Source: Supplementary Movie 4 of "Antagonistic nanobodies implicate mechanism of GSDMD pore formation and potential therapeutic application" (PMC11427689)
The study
The authors raised nanobodies (small single-domain antibodies) against human GSDMD, a protein that forms plasma membrane pores after inflammasome activation, and test what they do inside cells or when added to the medium.

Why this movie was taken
It follows individual cells given a GSDMD nanobody from outside. PMA-differentiated human THP-1 macrophages expressing C1C-tagBFP, which reports inflammasome assembly by gathering on ASC specks, were treated with MxiH (activates the NLRC4 inflammasome) in medium containing VHH-GSDMD-1, a low concentration of AF647-labelled VHH-ASC (a nanobody that binds ASC) and propidium iodide (PI, a DNA dye kept out by intact membranes). Live confocal; one focal plane is shown. The panels are unlabelled; probably, left to right: C1C-tagBFP (green), VHH-ASC-AF647 (cyan), PI, and bright field merged with green. The printed clock runs from 00:30 to 01:29, probably h:min after treatment; 16 frames, about 4 min apart if evenly spaced. Scale bar 25 µm.

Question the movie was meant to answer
Do the labelled nanobody and PI enter these cells, where and when, and how do the reporter and cell shape change over time?

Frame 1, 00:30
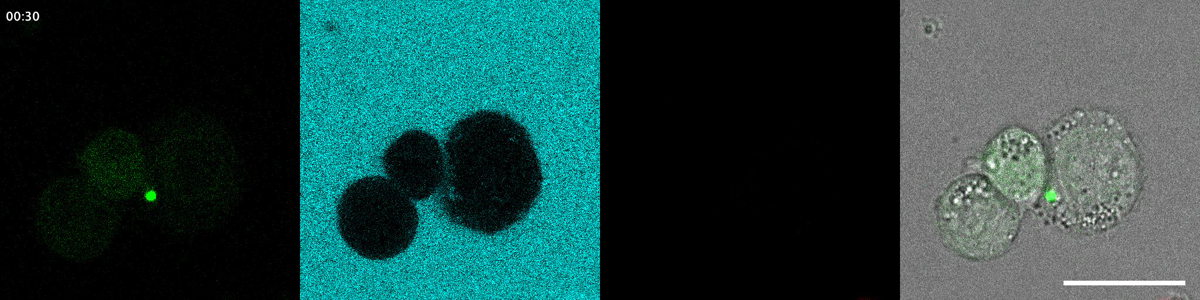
The system is a group of three human macrophages, one of which has already assembled an inflammasome while its plasma membrane still looks sealed. In this pathway, the bacterial needle protein MxiH is sensed in the cytosol by NAIP, which activates NLRC4. ASC then gathers into a single speck, where caspase-1 is activated and cleaves GSDMD. The freed N-terminal fragments form plasma membrane pores, through which ions and small proteins can pass; full lysis is a later step that can be uncoupled from them.

C1C-tagBFP has condensed into one compact speck at the inner-side margin of the largest cell, against its neighbours. The speck is probably this cell's own, although the contact makes ownership uncertain. The two smaller cells keep diffuse reporter and show no speck here, but a second plane of the same cells (Supplementary Movie 5) holds a tiny reporter focus at the margin of the middle cell, probably its own speck beginning.

All three cells exclude VHH-ASC from their cytosol, and none shows PI-stained DNA. A very faint VHH-ASC spot coincides with the speck, barely above the texture around it; it could be early leakage or medium in the contact. The experiment asks whether pores admit VHH-ASC, and by implication the similarly small, unlabelled VHH-GSDMD-1, and whether the cell then limits the damage or dies.

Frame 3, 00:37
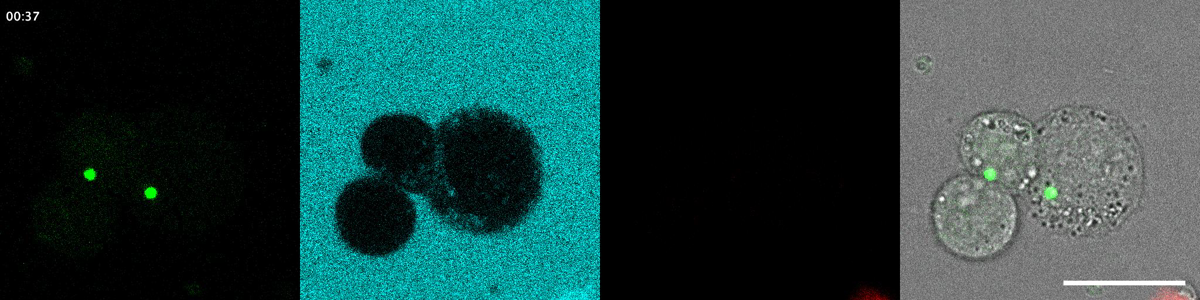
Both smaller macrophages are now assembling inflammasomes. In the middle cell, which touches the largest one, C1C-tagBFP is still mostly diffuse at 00:33, and by 00:37 one compact speck sits at its edge. The second plane of the same cells already shows a bright focus there at 00:33, so the speck formed outside this plane and moved into it. The cell's cytosolic reporter has fallen by about half since 00:30, so recruitment onto polymerising ASC takes at least several minutes after the first focus.

The third cell shows no speck in this plane, but in the second one its reporter gathers as an irregular cluster at 00:33 and as a compact speck by 00:37, with a faint VHH-ASC spot upon it.

The first speck now carries a distinct VHH-ASC spot at the same position, seen from 00:33. The middle cell's speck lacks one, which argues against reporter bleed-through. Probably a little nanobody is leaking through early GSDMD pores and being captured by ASC, although nanobody trapped in the cell contact is possible for the largest cell.

The cell interiors still largely exclude VHH-ASC and show no PI-stained DNA, whereas PI labels a structure, probably a dead cell, at the field edge. Gross permeabilisation has not occurred.

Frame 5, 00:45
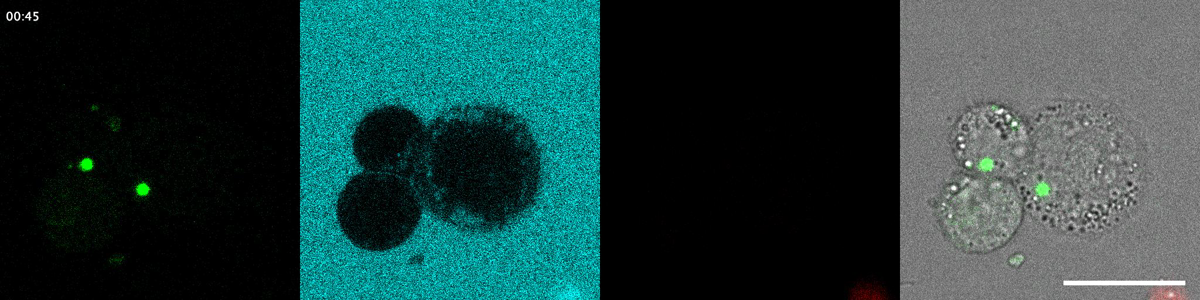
All three macrophages now hold specks, and two of them show signs of slow nanobody capture, without a breach large enough to fill the cytosol. The largest cell's bright-field outline has faded since 00:41, and a broad, patchy rim of intermediate VHH-ASC surrounds its dark core. Its overall width stays near 26 µm, so swelling is not evident. In the second plane of the same cells its dark profile narrows to a blurred core at the same time, which suggests the focal plane is drifting and cutting a sloping, perhaps ruffled margin. The rim is therefore more likely medium over that margin than nanobody in the peripheral cytosol.

The VHH-ASC spot near its speck has become fainter and diffuse, probably through focus. PI-stained DNA is absent.

The middle macrophage keeps its speck while its cytosolic reporter goes on falling, so recruitment continues, yet it still excludes VHH-ASC: assembling ASC has not opened a detectable route for the nanobody. The third cell retains diffuse reporter and a sharp boundary, but it is not an unresponsive neighbour, because in the second plane its compact speck carries a faint VHH-ASC spot. Nanobody can apparently enter a cell that still looks round and intact.

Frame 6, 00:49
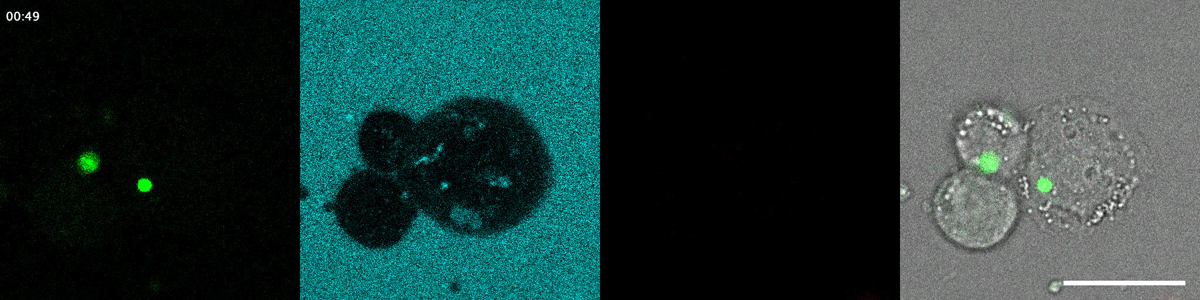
The largest macrophage accumulates VHH-ASC on its speck while its cytosol still excludes it. The spot reaches about the level of the medium, supporting slow leakage through GSDMD pores and capture on ASC, although this plane also shows it better.

The focal plane has dropped, probably close to the coverslip, since background light in the reporter channel rises and granule contrast reverses. The cell's broad, smooth outline, about 28 µm wide here and nearer 20 µm in the second plane of the same cells, is therefore probably its spread base and not evidence of swelling. The patchy rim is no longer in view. Several VHH-ASC pockets lie within the outline, and a bright curved line marks its contact with the neighbours; these are probably medium held beneath a folded lower membrane or in the contact, although macropinocytosis is possible. Nanobody entering the cytosol would raise the signal evenly.

The second cell's speck looks broader and dimmer, probably defocused rather than dispersing, and remains without clear VHH-ASC. The third cell is round and dark, but in the other plane the VHH-ASC spot on its speck is strengthening, so it too is admitting nanobody. None of the three shows PI-stained DNA, so there is no sign of lysis.

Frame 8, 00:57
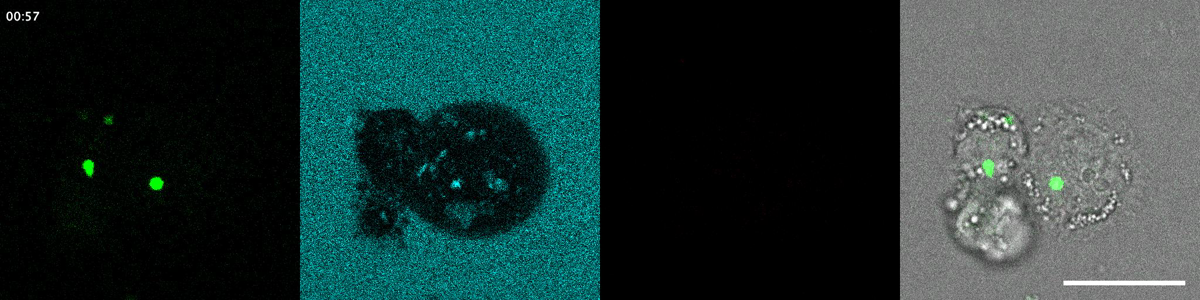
The third macrophage abruptly loses its smooth shape, some 20 minutes after its speck formed. It is still round with diffuse reporter at 00:53, but by 00:57 it is blebbed and refractile, and near the coverslip its VHH-ASC-excluding area has shrunk to a ragged core. The second plane of the same cells shows why: the body has bulged out of this plane as smooth lobes that still sharply exclude VHH-ASC and hold their diffuse reporter. Inside the dark lobes, VHH-ASC on the speck now reaches the level of the medium. Limited nanobody entry therefore preceded the shape change, and the cell has not lysed; PI-stained DNA is absent.

In the largest macrophage, the VHH-ASC spot keeps brightening to well above the level of the medium and moves about 2.5 µm inward with the C1C speck. Trapped medium could not become brighter than the medium itself, so this is strong evidence for binding to ASC. Its cytosol stays dark, fitting slow entry with capture.

The second cell's speck has sharpened and gained a tail toward the contact, probably a reshaping of its own speck because the third cell's lies elsewhere. Its margin has become ragged, and its speck carries at most a faint VHH-ASC trace.

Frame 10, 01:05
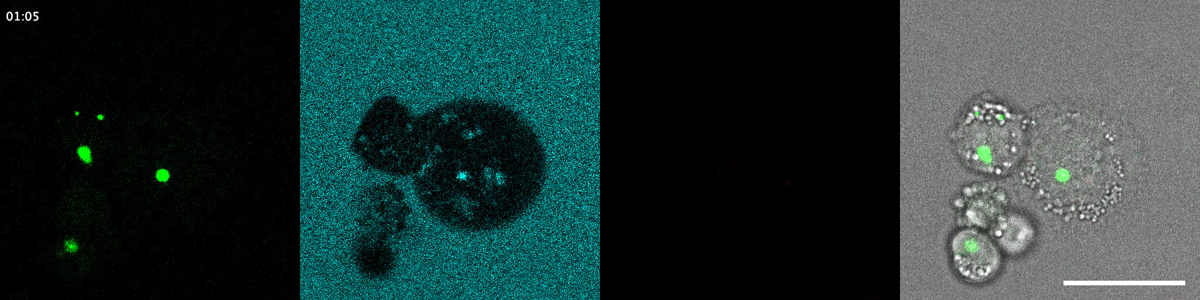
The third macrophage breaks up into separate bodies without visibly lysing. By 01:01 it is a cluster of small blebs with two rounded lobes. A different lobe is sharply dark in VHH-ASC at each time point, and the second plane of the same cells shows both lobes dark at 01:01, as expected of sealed lobes at different heights. PI-stained DNA is still absent. This looks more apoptotic than lytic. In mouse macrophages lacking GSDMD, caspase-1 triggers caspase-3 activation and blebbing (PMC6505044), and VHH-GSDMD-1 might favour that here, but large pyroptotic blebs remain possible. Intermediate VHH-ASC among the small blebs could be medium or partial entry. By 01:05 one lobe shows a fuzzy reporter focus: its existing speck coming into view, which the other plane shows sharp and marked by VHH-ASC.

The second macrophage re-rounds and keeps its tailed speck as its neighbour pulls away, so the tail belongs to it. Its speck has at most a faint VHH-ASC trace, absent from the other plane. Two small reporter puncta near its granules sharpen, perhaps through focus.

The largest macrophage holds steady. VHH-ASC on its speck levels off near twice the medium, its cytosol stays dark and some pockets fade, suggesting limited leakage rather than progressive rupture.

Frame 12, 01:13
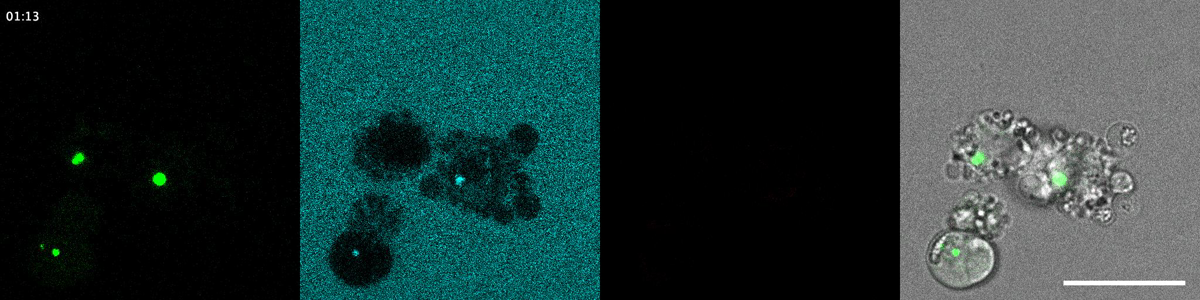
The largest macrophage, steady in outline since about 00:49, abruptly contracts and blebs. By 01:09 its broad, round profile has collapsed into a bulging lobe and a knobbly margin, and by 01:13 it is a cluster of rounded blebs that largely exclude VHH-ASC. Its speck keeps bound nanobody at about twice the medium level, no higher than before the collapse, so blebbing has not opened a freer route to the ASC. The second macrophage blebs over the same interval around a dark core, its speck still without clear VHH-ASC; its two small puncta leave the plane by 01:13 or have joined the speck.

The third cell's compact speck is now in focus here and carries VHH-ASC from 01:09, clearer by 01:13, inside a dark lobe that still holds faint diffuse reporter. Nanobody gets in and ASC captures it, yet bulk cytosol is retained.

PI-stained DNA remains absent in all three. Actomyosin-driven, apoptosis-like fragmentation with limited GSDMD leakage probably fits better than lysis, though caspase-3 is not measured. In both marked cells nanobody reached the speck before the cell fragmented, so leakage came first. Intermediate VHH-ASC between blebs could be medium or partial entry.

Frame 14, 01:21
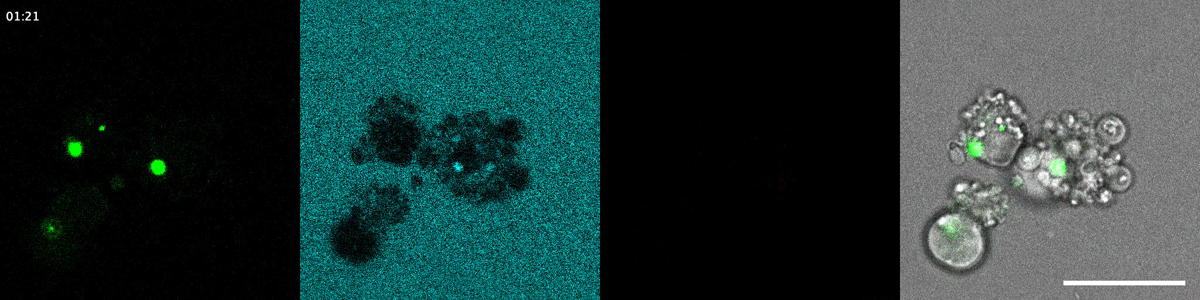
The three macrophages persist as blebbed but compartmentalised bodies, without progressing to lysis. Blebs rearrange around the largest cell, while the second forms a smoother rounded lobe. Dark regions still exclude VHH-ASC, and none shows clear PI-stained DNA; at most, a barely detectable PI trace appears in the largest cell, far below the staining of cells that lyse under the control nanobody (Supplementary Movie 6).

A small body with faint C1C-channel signal appears near the third macrophage at 01:17, and a similar one lies near the largest cell at 01:21, both excluding VHH-ASC to some degree. They could be apoptotic bodies or detached blebs, but similar bodies drifted through the field from the start, before any cell here had broken up, so they cannot be assigned to these cells.

VHH-ASC remains on the largest cell's speck. The third cell's speck keeps it at 01:17, then appears to lose it as the reporter blurs into a halo. This is defocus, not release: the second plane of the same cells shows that speck sharp and still marked at 01:21. A reporter punctum is again visible in the second cell, suggesting that at least one had left the plane; VHH-ASC marks neither it nor, clearly, the main speck.

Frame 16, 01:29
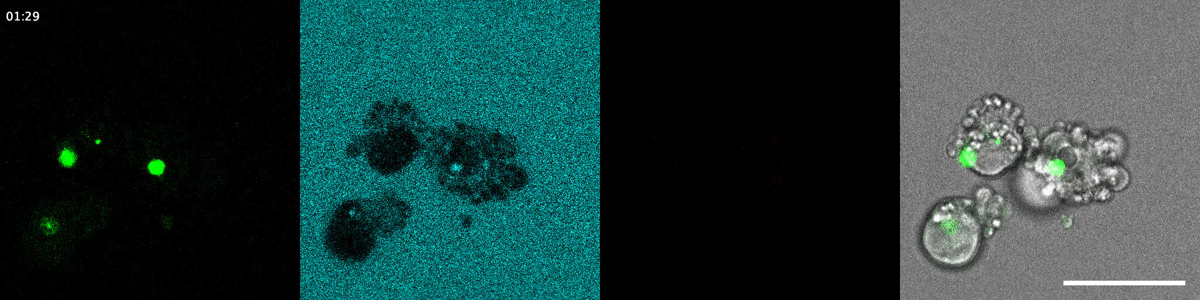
The macrophages end the movie as compartmentalised bodies that still have not visibly lysed. The second cell's main lobe becomes rounder and still sharply excludes VHH-ASC. In the largest cell the blebs crowd together, and a smooth lobe outside the focal plane becomes more prominent beside its speck; this could be slow ballooning or just movement. None of the three shows clear PI-stained DNA.

VHH-ASC stays on the largest cell's speck without filling its dark compartments. The third cell's reporter focus is hazy here, but the second plane of the same cells shows its speck sharp and still carrying VHH-ASC at 01:29. The small VHH-ASC spot beside the haze in this plane is therefore not that speck, and is probably trapped medium. The second cell's speck now sits at its lobe margin, still without a clear VHH-ASC spot; it probably remains enclosed, so access differs between cells.

The small body with faint reporter-channel signal drifts away from the cells; its origin remains uncertain. Overall, limited nanobody entry without PI-positive lysis fits restrained GSDMD pore activity. In the control-nanobody recording (Supplementary Movie 6), cells fill with VHH-ASC and stain with PI within a similar period, which supports a role for VHH-GSDMD-1, although each movie follows only a few cells.

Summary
In this pathway, cytosolic MxiH activates NLRC4, ASC gathers into a speck, and caspase-1 frees GSDMD fragments that form membrane pores. The three macrophages ran this program within minutes of each other. The largest had a C1C-tagBFP speck at 00:30. A second plane of the same cells (Supplementary Movie 5) shows the second cell's focus starting at 00:30, in this plane by 00:37, and the third's gathering at 00:33 and compact by 00:37. Cytosolic reporter in the second cell then kept falling until about 00:45.

VHH-ASC marked the largest cell's speck from 00:33, rose to about twice the medium level by 01:05, then levelled off, while the cytosol stayed dark. The third cell's speck was marked from 00:37 in the second plane. A spot brighter than the medium cannot be trapped medium, so slow leakage through a few GSDMD pores, with capture on ASC, is the likely explanation. The third cell blebbed at 00:57; the largest and second followed by 01:09–01:13. All three ended as compartmentalised bodies without clear PI-stained DNA: inflammasome assembly and limited permeability, then apoptosis-like fragmentation, without visible lysis.

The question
The movie answers this largely, with help from the second plane. VHH-ASC enters two cells and collects on their ASC specks: the largest from 00:33 (clear at 00:57 and 01:13) and the third from 00:37 (visible in this plane from 01:09). Neither cytosol fills evenly, and the second cell's speck never shows clear VHH-ASC. PI does not clearly enter any of the three; the PI at 00:45 marks a structure at the field edge. C1C-tagBFP changes from diffuse to specks, and round cells become blebbed bodies (00:30 versus 01:13 and 01:29). The displayed plane changes, notably at 00:49, so exact entry times stay uncertain. With a control nanobody (Supplementary Movie 6), cells fill with VHH-ASC and take up PI, which supports but, with so few cells, does not prove that VHH-GSDMD-1 prevented lysis.

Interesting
First, the second cell's speck stayed without clear VHH-ASC for over 50 minutes, whereas the third cell's, formed at nearly the same time, was marked by 00:37. Pore number or membrane repair may differ between cells. Confidence is moderate: two planes agree, but focus could contribute. Full Z-stacks, repair inhibition and GSDMD-knockout cells would test this.

Second, all three cells fragmented into bodies that largely excluded VHH-ASC, and in the two marked cells nanobody entry came first, by about 20 minutes in the third cell and over 30 in the largest. Restrained GSDMD may divert caspase-1 signalling towards caspase-3, as in GSDMD-deficient mouse macrophages (PMC6505044). The order is clear, the mechanism a guess. A caspase-3 reporter and caspase inhibitors would test it.

Third, VHH-ASC on the largest cell's speck rose until about 01:05 and then levelled off, even through blebbing. Pores may have closed or been blocked or removed; GSDMD pores can open and close within tens of seconds (PMC8748731). Filled binding sites would look similar, so confidence is low. Adding a second-colour VHH-ASC late would separate these.

